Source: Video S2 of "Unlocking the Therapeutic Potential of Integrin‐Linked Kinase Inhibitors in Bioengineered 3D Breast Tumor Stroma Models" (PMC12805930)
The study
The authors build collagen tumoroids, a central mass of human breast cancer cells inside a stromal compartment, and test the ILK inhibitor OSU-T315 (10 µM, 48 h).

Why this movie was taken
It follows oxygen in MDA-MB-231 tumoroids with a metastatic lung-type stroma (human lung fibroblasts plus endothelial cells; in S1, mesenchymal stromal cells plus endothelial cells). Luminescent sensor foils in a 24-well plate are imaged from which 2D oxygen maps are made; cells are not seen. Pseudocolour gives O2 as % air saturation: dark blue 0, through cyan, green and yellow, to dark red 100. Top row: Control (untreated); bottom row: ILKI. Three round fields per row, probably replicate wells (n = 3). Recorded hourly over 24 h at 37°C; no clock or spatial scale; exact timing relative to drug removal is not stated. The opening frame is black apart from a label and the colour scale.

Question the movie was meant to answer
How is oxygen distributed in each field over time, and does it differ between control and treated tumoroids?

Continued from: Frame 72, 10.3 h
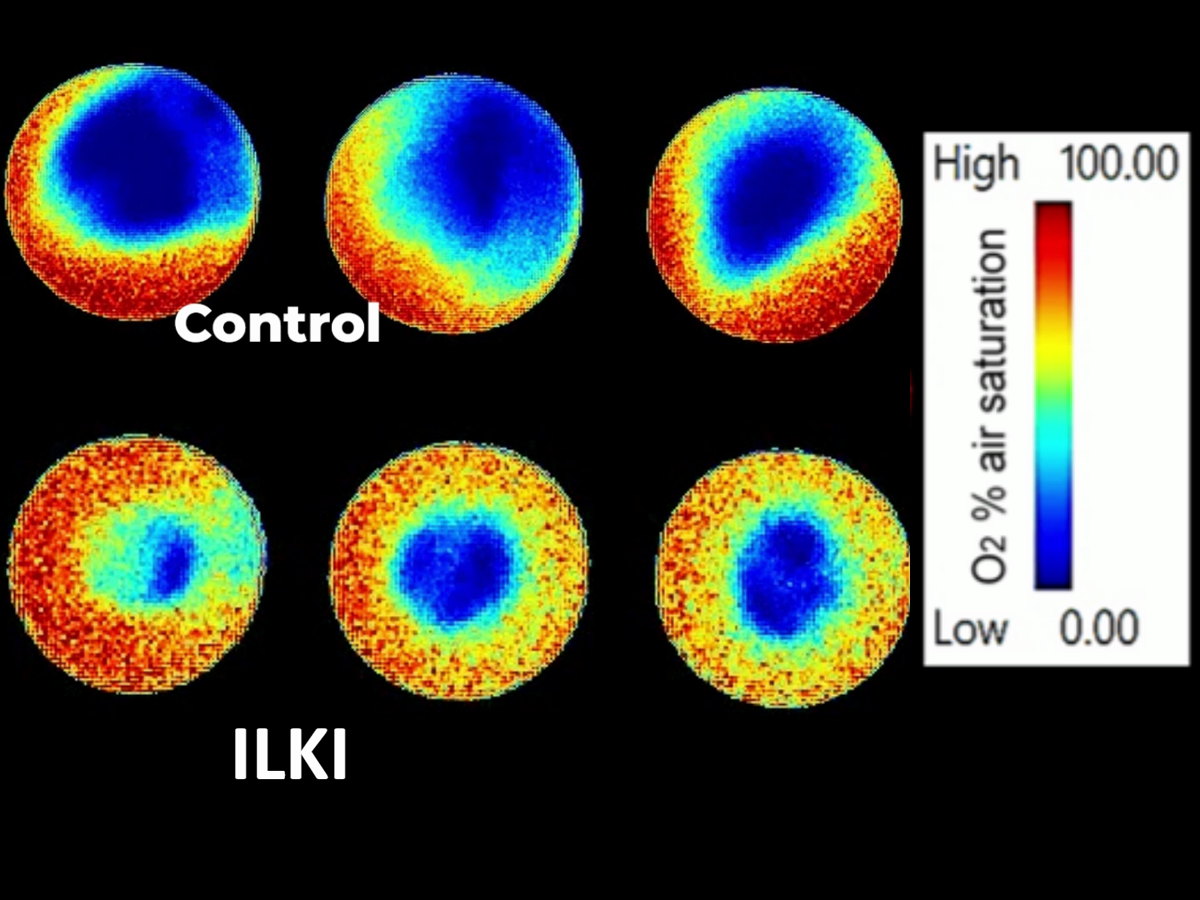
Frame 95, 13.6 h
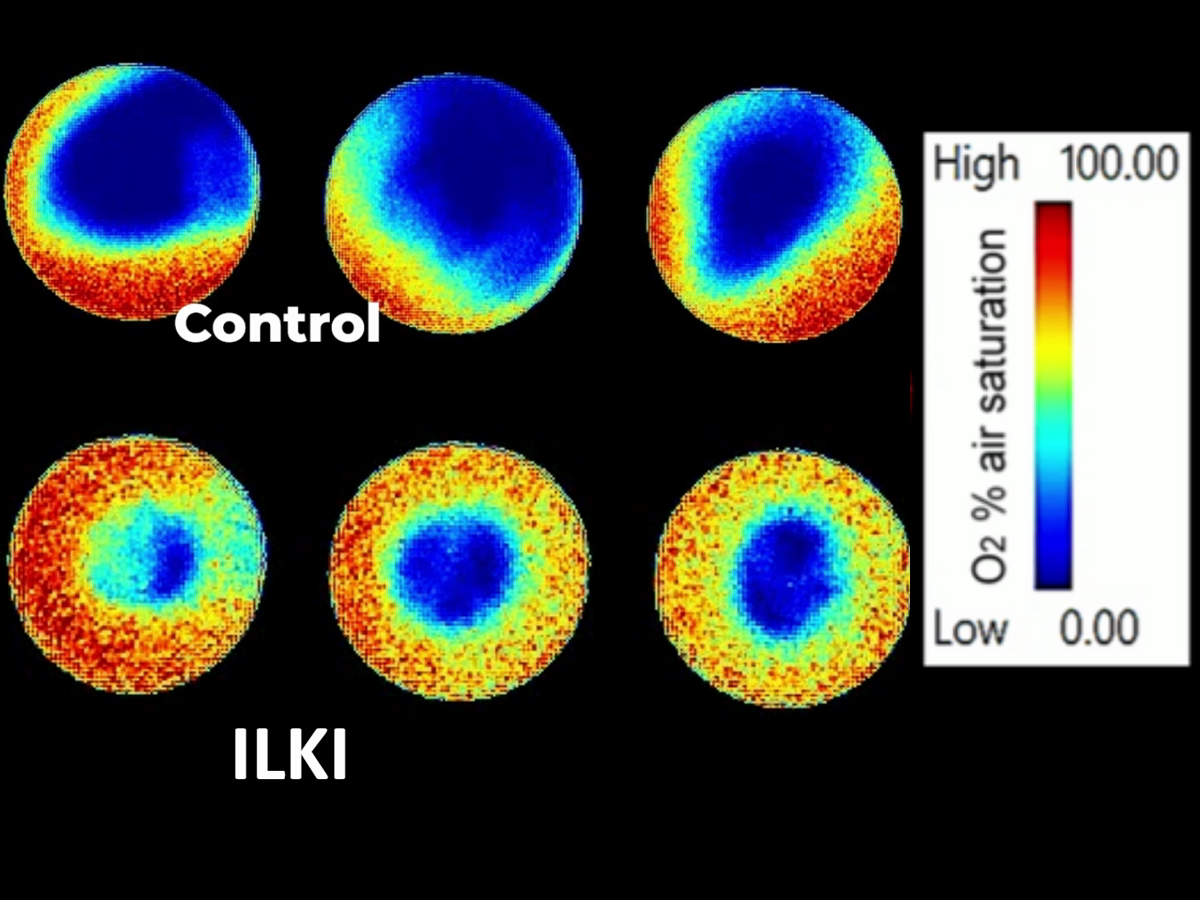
The untreated tumoroids are approaching their supply limit at different rates, and the second is now catching up. Its near-anoxic zone (0-5% air saturation) spreads in two steps from a narrow strip, about a tenth of the well, to more than a third of it, reaching the wall. The other two also keep expanding, more slowly: near-anoxic area grows from roughly 25 to 35% of the well in the first and 14 to 20% in the third, and their flanks lose about 10-17 points. Respiration there therefore still exceeds inflow. Far-side stroma in all three stays much better oxygenated.

Oxygen should cross a few millimetres of medium or gel within hours, so the second well's late spread probably needs rising demand, such as metabolic recovery or cell growth, or falling supply as mixing settles. The spread of low oxygen does not itself show cells moving outward. Cells kept this hypoxic typically stabilise HIF-1α and rely more on glycolysis, though neither is measured here.

The treated cores keep their small, severely depleted outlines and deepen by only a few points. Such slow change strengthens the case for lower total respiration after ILKI, but differences in cell number or placement could still explain it.

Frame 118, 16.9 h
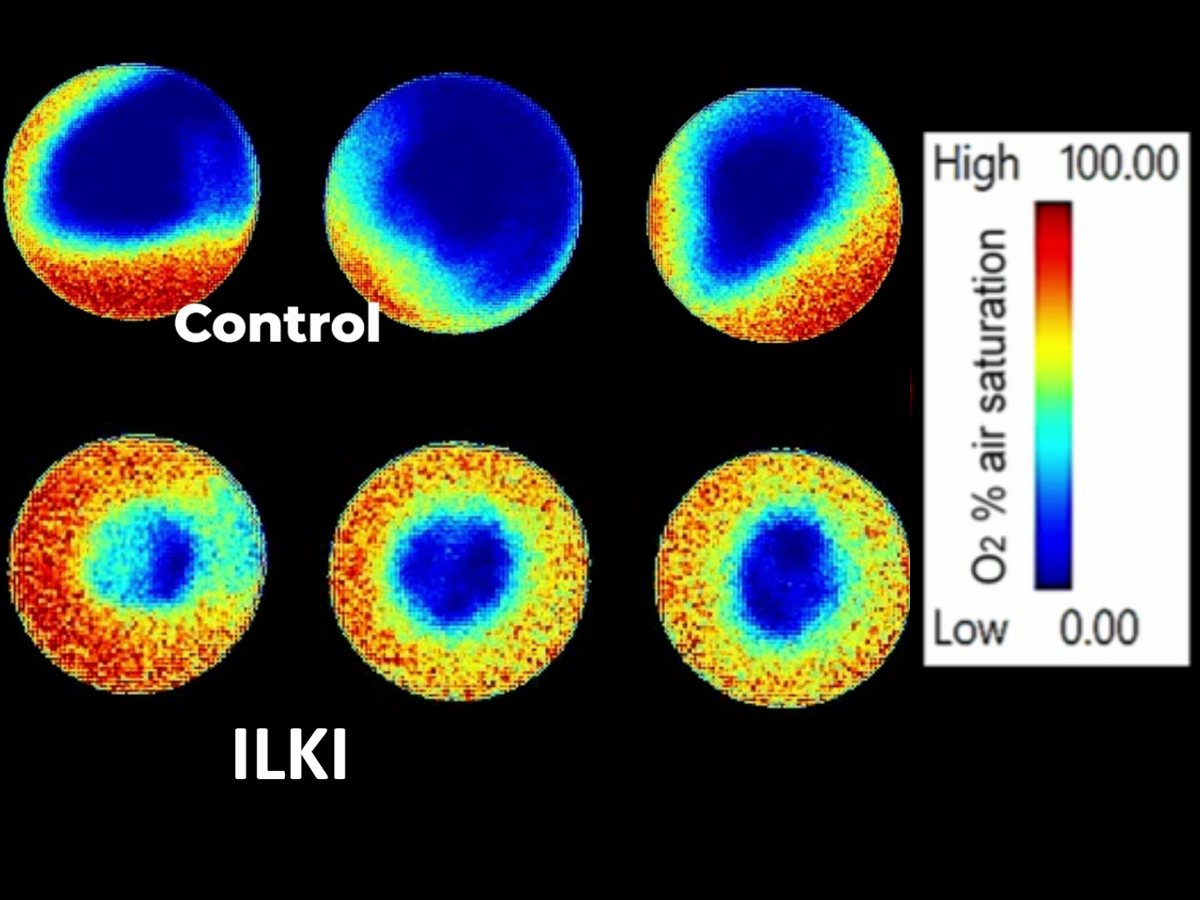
The second untreated tumoroid is still tipping toward demand exceeding supply, while the first and third are closer to settling. In the second, the last moderately hypoxic sector near the wall falls stepwise from about 25% to 15% air saturation, and the opposite flank from about 57% to 44%. The cores of the first and third barely grow, but in each the stroma along one flank still loses about 10 points while the best-supplied side holds nearly steady.

Because those far sides hold steady, a fall in oxygen supply shared by all the wells is unlikely. Slowly rising respiration fits better, although local changes in mixing or gel could contribute. MDA-MB-231 cells typically take a day or more to double, so growth over three hours could add only modestly.

The treated cores stay confined, but they too are slowly losing oxygen. Their averages slip by about 1-4 points, to roughly 10% in the second and third, and the moderately depleted area of the first (below 50%) grows from about 24 to 29% of its well. Their cells evidently keep respiring, with no sign of recovery in oxygen, and the persistent contrast still fits reduced total oxygen demand after ILKI without proving it.

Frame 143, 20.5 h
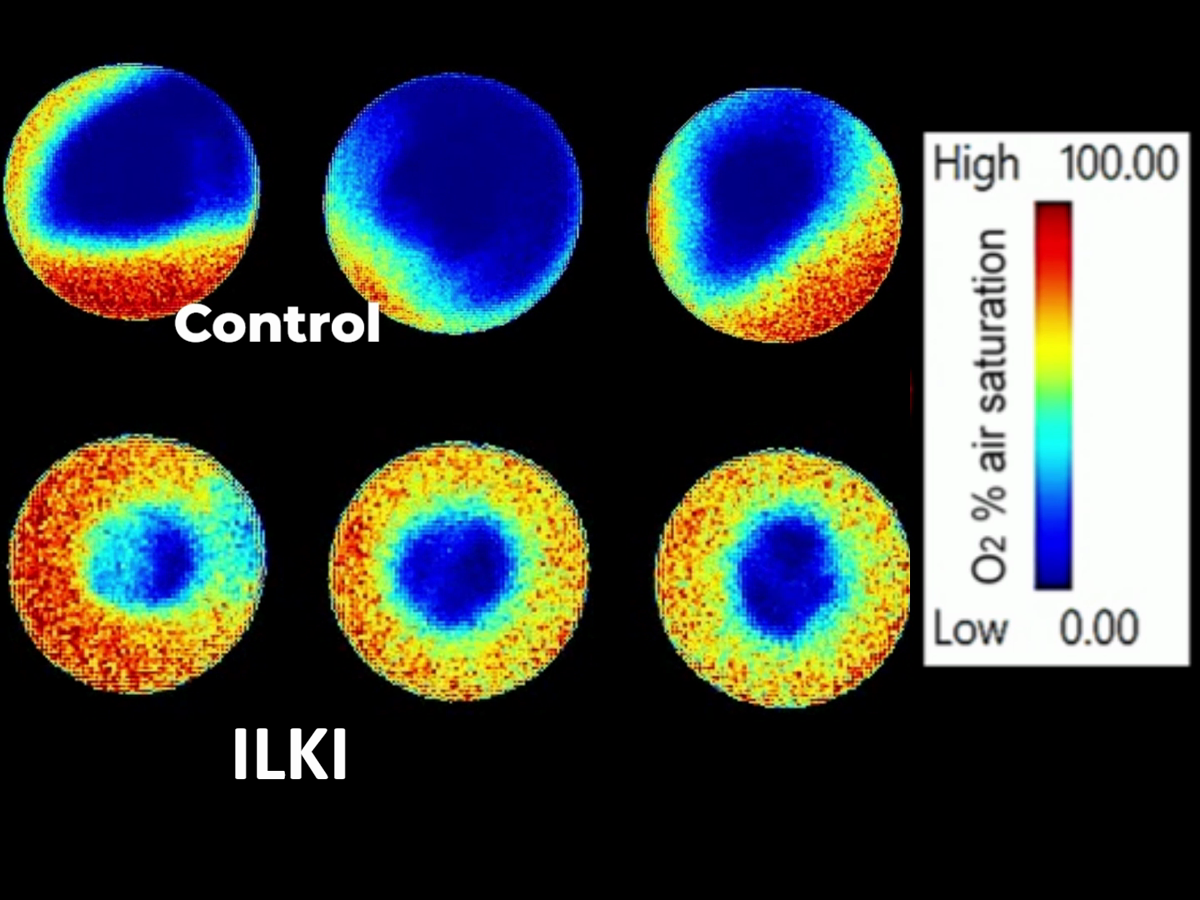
Both sets of tumoroids are now nearer a steady state, with respiration almost matched by diffusive supply. In the controls, the near-anoxic core barely expands in the third and modestly in the first. The second still loses oxygen along its remaining better-oxygenated flank, from about 44 to 35% air saturation, and the third loses a similar amount on one side. The second's overall loss is nevertheless slower than before, so its tipping toward excess demand is easing.

After OSU-T315, the cores stay confined at roughly 5-15% and keep deepening slowly. The first's core loses about 3 points as its depleted patch widens, and the surroundings drift down by only about 1-3 points, or 5 along the wall beside it. Each step is close to sensor fluctuation, but the downward direction has been consistent in all three wells. This gives no sign of progressive respiratory loss, and would fit surviving cells maintaining or slightly raising their demand.

The settled contrast still fits lower total respiration after ILKI, but hypoxic area is not a linear measure of it. Near the supply limit, modest differences in cell number or gel thickness can greatly enlarge the depleted zone. Control depletion also reaches the well wall in places while treated depletion is mostly central, so tissue placement may contribute.

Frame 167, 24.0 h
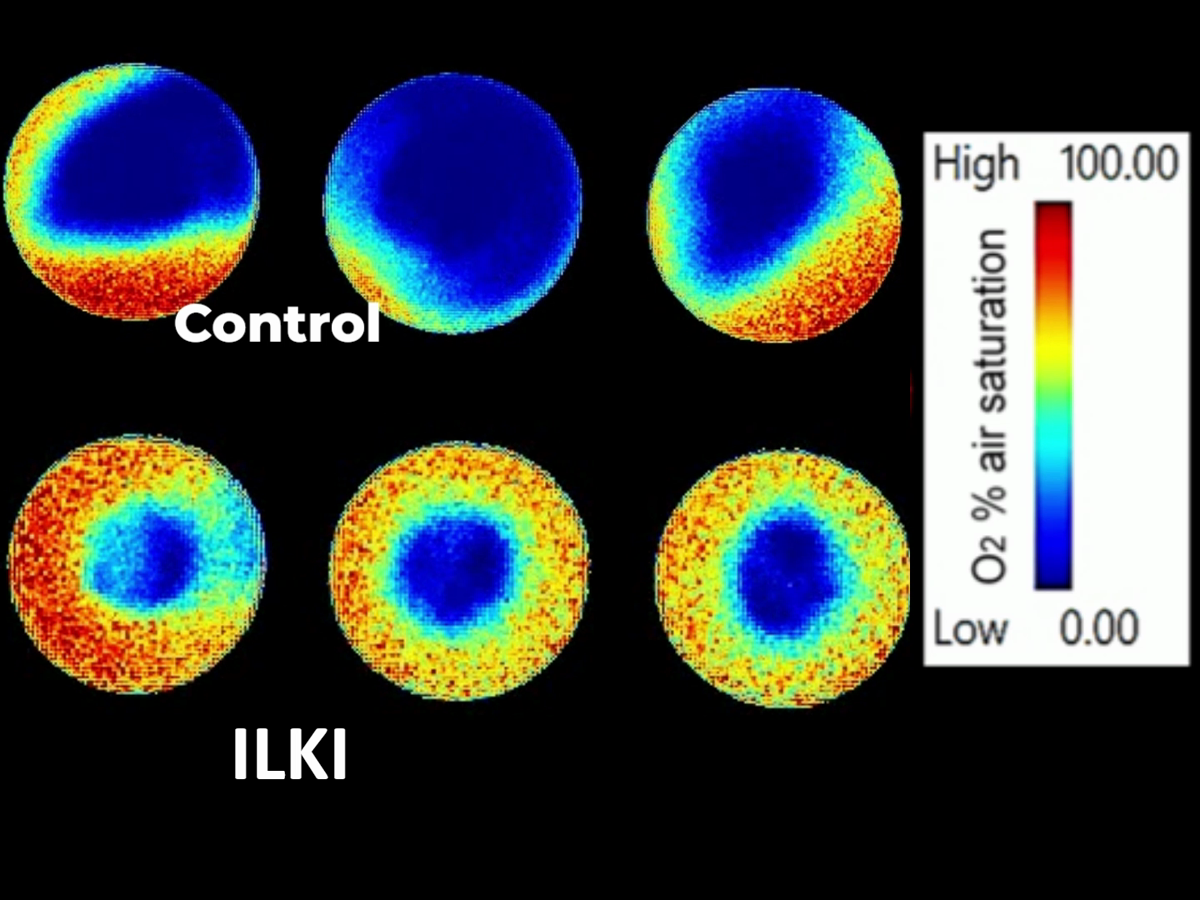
Both groups now approach a steady state without fully reaching it. Control cores remain near-anoxic at about 0-5% air saturation, and the first's borders are almost fixed. The second is still drawing down its last oxygenated flank, which falls from about 60 to 51% at its best-supplied edge, and the third loses another 7 points along one side, so demand there still slightly exceeds supply.

After OSU-T315, the cores stay confined at roughly 5-15% and creep downward by another 1-3 points. The first changes most, as moderate depletion (about 35-45%) becomes more continuous from its core to the nearest wall. This qualifies my view that treated depletion is mainly central, and fits cells that still respire at 24 h rather than progressive loss.

The controls finish with broader hypoxia in all three wells, which fits fewer living cells or lower respiration per cell after ILKI. They reach it in 15 recordings against about 23 for the treated row, so uneven updating does not create this contrast. Yet treated surroundings, at roughly 60-80%, are often less oxygenated than the far sides of the first and third controls, so oxygen sparing is not uniform. Off-centre control tissue could explain part of the contrast, and viability or cell-number measurements would be needed to separate these causes.

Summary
Each tumoroid sets its oxygen level by balancing respiration in cancer and stromal cells against oxygen diffusing in through medium and collagen. In the treated tumoroids, depletion formed early: by 2.6 h two cores held about 0-15% air saturation, with surroundings at 60-80%. At about 4.9-8 h oxygen rose and fell again in all three wells together, so a shared disturbance is likelier than independent changes in their cells. The cores afterwards stayed confined, but all three kept deepening slowly to average about 7-11% by 24 h.

Untreated tumoroids began near the ceiling and drew oxygen down later and further. Two had severely hypoxic zones by 8.0 h, and the cores were near-anoxic at about 10-14 h. Hypoxia then spread outward, most strongly in the second, where about 70% of the well was below 10% by 24 h. As the cores ran out of oxygen, their respiration probably became supply-limited, so remaining demand was met at the expense of neighbouring tissue. Both groups approached a steady state, but the second and third controls were still losing oxygen along one flank.

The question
The movie answers the spatial part clearly and the treatment part only partly. Oxygen is lowest in a central or off-centre core and rises outward (8.0, 13.6 and 24.0 h). The apparent difference reverses: treated cores are more depleted at 2.6 h, whereas control hypoxia is broader in all three wells at 13.6 and 24.0 h. The rows do not share a clock, with about 23 treated maps against 15 control maps. Yet at the fifth map of each row two treated cores still had more severe hypoxia, and the controls end broader after fewer maps, so uneven updating explains neither contrast by itself. The controls' start at the scale's ceiling suggests a different calibration or starting state. The late contrast fits fewer living cells or less respiration per cell after ILKI. Oxygen sparing is not uniform, however, and three probable replicates with unequal tissue placement, no cell counts and no cell-free control cannot establish the cause.

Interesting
1. Treated cores stay severely hypoxic for most of the day, so respiring cells almost certainly persist there. In the companion movie with mesenchymal stroma, treated cores kept about 28-33%, against about 8-29% here by the same measure. Lung-type stroma might therefore protect cells from the drug. Confidence is low, as the movies are separate runs. Live/dead staining with cell-type markers in both stromas, then regrowth after washout, would test this.

2. Treated oxygen falls fast and then only creeps down, while control depletion keeps growing for many hours. The drug might block a slow rise in demand, through growth or metabolic recovery, or the rows may simply start at different stages. Confidence is low: untreated tumoroids in the companion movie reached compact, near-final cores within about four to six maps, so this slow course is not general. Any effect may not run through ILK, since OSU-T315 still suppresses B cells lacking ILK [PMC6157143]. Synchronised recordings after re-equilibration in air, with DNA content, Seahorse respirometry and ILK knockdown, would separate these.

3. Control hypoxia spreads asymmetrically to the wall, while treated cores keep compact outlines. Untreated cells may have spread, as breast cancer cells invade lung-fibroblast stroma more than mesenchymal stroma in a related model [PMC12801187]. However, constructs in that model are laid onto the sensor foils, so the tissue here may simply sit off-centre. Confidence is low, since oxygen maps do not show cells. Registering the maps to confocal images of labelled cancer, fibroblast and endothelial cells would test this; blocking respiration with rotenone plus antimycin should abolish any gradient caused by mitochondria.

